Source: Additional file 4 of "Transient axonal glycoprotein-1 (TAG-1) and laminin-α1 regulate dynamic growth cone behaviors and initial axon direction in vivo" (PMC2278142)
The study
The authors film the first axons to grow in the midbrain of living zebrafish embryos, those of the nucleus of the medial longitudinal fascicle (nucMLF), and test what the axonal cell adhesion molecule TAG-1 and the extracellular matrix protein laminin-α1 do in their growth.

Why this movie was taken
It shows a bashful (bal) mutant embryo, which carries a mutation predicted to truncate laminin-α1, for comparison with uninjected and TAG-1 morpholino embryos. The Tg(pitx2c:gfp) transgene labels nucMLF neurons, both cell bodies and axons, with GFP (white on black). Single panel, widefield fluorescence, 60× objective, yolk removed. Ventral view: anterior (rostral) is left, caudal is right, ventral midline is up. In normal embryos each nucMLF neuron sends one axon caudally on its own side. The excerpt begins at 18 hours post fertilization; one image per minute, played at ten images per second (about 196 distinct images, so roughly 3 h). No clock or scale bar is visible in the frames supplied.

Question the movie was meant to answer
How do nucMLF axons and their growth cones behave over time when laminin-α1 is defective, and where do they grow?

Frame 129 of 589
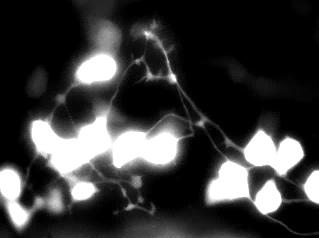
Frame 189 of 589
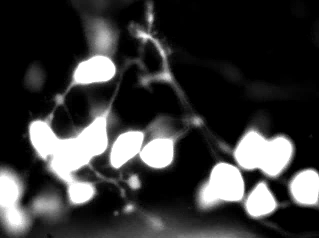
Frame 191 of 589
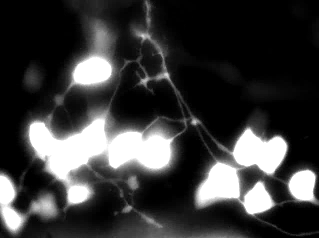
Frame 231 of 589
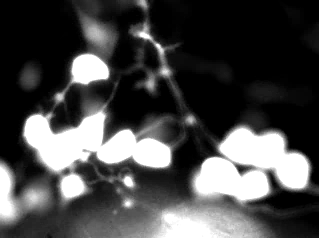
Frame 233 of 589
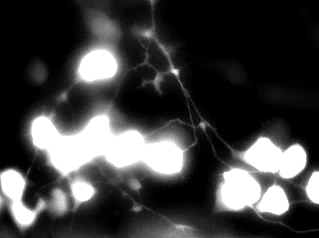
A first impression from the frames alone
Shaft protrusions emerge mainly from the caudal face of the misrouted axons. Frames: spikes, tufts and fingers appear repeatedly on the caudal side of the bundle (118, 185–201, 231, 268, 319, 395–419, 503–587). Comparable spikes on the rostral side of the same stretch are rarer, apart from the side branch and the tip lobe. Inference: the shaft may still read a rostrocaudal cue even though the tip ignores it, so the defect may lie in stabilising a caudal response rather than detecting the cue. The notes list individual spikes but not the side bias.

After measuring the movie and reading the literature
Caudal axon spikes arise mostly from one site
In one laminin-mutant fish embryo the spikes on the tail-facing side of one misrouted axon bundle are real, but most come from a single spot that kept nearly the same place for at least 100 minutes, so they are too few independent events to show that the axon shaft senses a head-to-tail cue.

What could not be tested comes first. Whether the shaft senses a rostrocaudal cue would need many stray shafts scored blind, including uninjected ones. Here there is one bundle in one bashful (laminin-alpha1) embryo, plus one measured shaft in a TAG-1 morphant. Scoring was automated but not blind.

The asymmetry is real on one stretch. Between the side branch and the tip node, off-shaft peaks were caudal 142 times and rostral 42 times in 178 images; before the view change at frame 398 they were 96 versus 11, afterwards 46 versus 31. Painted spikes were recovered on both sides in the earlier period. With a looser threshold the bias shrinks to 253 versus 185.

The spikes are not separate events. At the middle threshold, 161 of 189 caudal detections link into one track, frames 56 to 581. At the stricter one the same rule gives three consecutive tracks holding 133 of 142. Up to frame 397 the strongest peak stays near x 164, y 51 in the image while the junction moves toward it, from 31 to 10 px away. So one place extended and withdrew filopodia for about 100 min; its continuation after frame 398 is likely but crosses a cut.

Its probable origin is a growth cone lobe. In frames 2-47 the growth cone protrudes on both faces; the rostral part appears to become the side branch and ring filament, the caudal lobe the tuft. This is read by eye across a focus jump at frame 53. Why the site persists is untested.

Evidence against my reading: before frame 398 there were 2-4 caudal tracks and no rostral one, so a small local bias in sites remains possible, and the TAG-1 morphant shaft gave 49 caudal and 4 rostral detections, although the images show mainly one bead at a bend. Against the first reader: over the whole movie longer-lived tracks number 12 rostral and 5 caudal at the middle threshold, and two other stretches lean rostral, though both are contaminated. The caudal face is also the medial face and, early on, the convex face.

The source paper reports excess bal branching, mostly from shafts, and suggests stalling as a cause. Figures 4 and 6 do not score side. It is the only paper opened; searches found no side bias in titles or openings.

Conclusion: observation partly confirmed as a local excess, mostly from one site; interpretation not supported.

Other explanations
(a) The shaft reads a rostrocaudal cue (first reader). For: 96 versus 11 early detections, 2-4 versus 0 early tracks; 49 versus 4 on the TAG1MO shaft. Against: mostly one site; no caudal excess on two other stretches, contaminated; the side branch, the largest protrusion, is rostral. The needed tests (many stray shafts scored blind, uninjected stray axons, plus-end imaging, laminin beads) cannot be run on these movies. About 8%.
(b) Convex face. For: the shaft bows caudally in 95% of early images, mean 2.5 px; the TAG1MO bead lies on the convex side of a bend. Against: the bow is slight and nearly gone after 398 (0.35 px) while caudal detections continue. About 25% as a contributor.
(c) Medial rather than caudal. The shaft runs at about 119 degrees (0 caudal, 90 medial), so this face also points to the midline. Not separable here; about 10%.
(d) Rostral face occupied by the side branch and ring filament. True at the ends; in the middle 60% painted rostral spikes were recovered, so not simple masking. The rostral lobes of the same growth cone becoming the branch could still leave less to protrude there.
(e) Imaging artefact. Unlikely for the tuft, which is seen in several scenes; likely for some weak rostral detections after 398.

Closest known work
PMC2278142 (opened, the source) is the nearest paper opened: same movie, shaft branching in bal, stalling-linked branching proposed. Left as new: only the side count on one stretch and the finding that it is mostly one long-lived site. PMC3549987 (search abstract only, not opened): zebrafish motor axons branch by growth cone bifurcation and later by collaterals; other neurons, no laminin, no side bias. PMC3990184 (abstract only, not opened): EGFR asymmetry and dynamic versus static filopodia in fly branching; related theme only. Paused growth cones leaving active zones on the shaft is recalled, not tested: searches did not return such a paper. Searches for side or curvature bias gave no match in titles or openings.

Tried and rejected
Counting detections as independent: rejected, since one to three tracks supply most of them. Lower bundle and upper shaft as clean replicates: rejected as contaminated. TAG1MO shaft as a replicate: not accepted, by eye mostly one bead at a bend. Pure masking of the rostral middle stretch: rejected by painted spikes, before frame 398 only. A claim that the site is fixed in tissue was narrowed to fixed in the image.

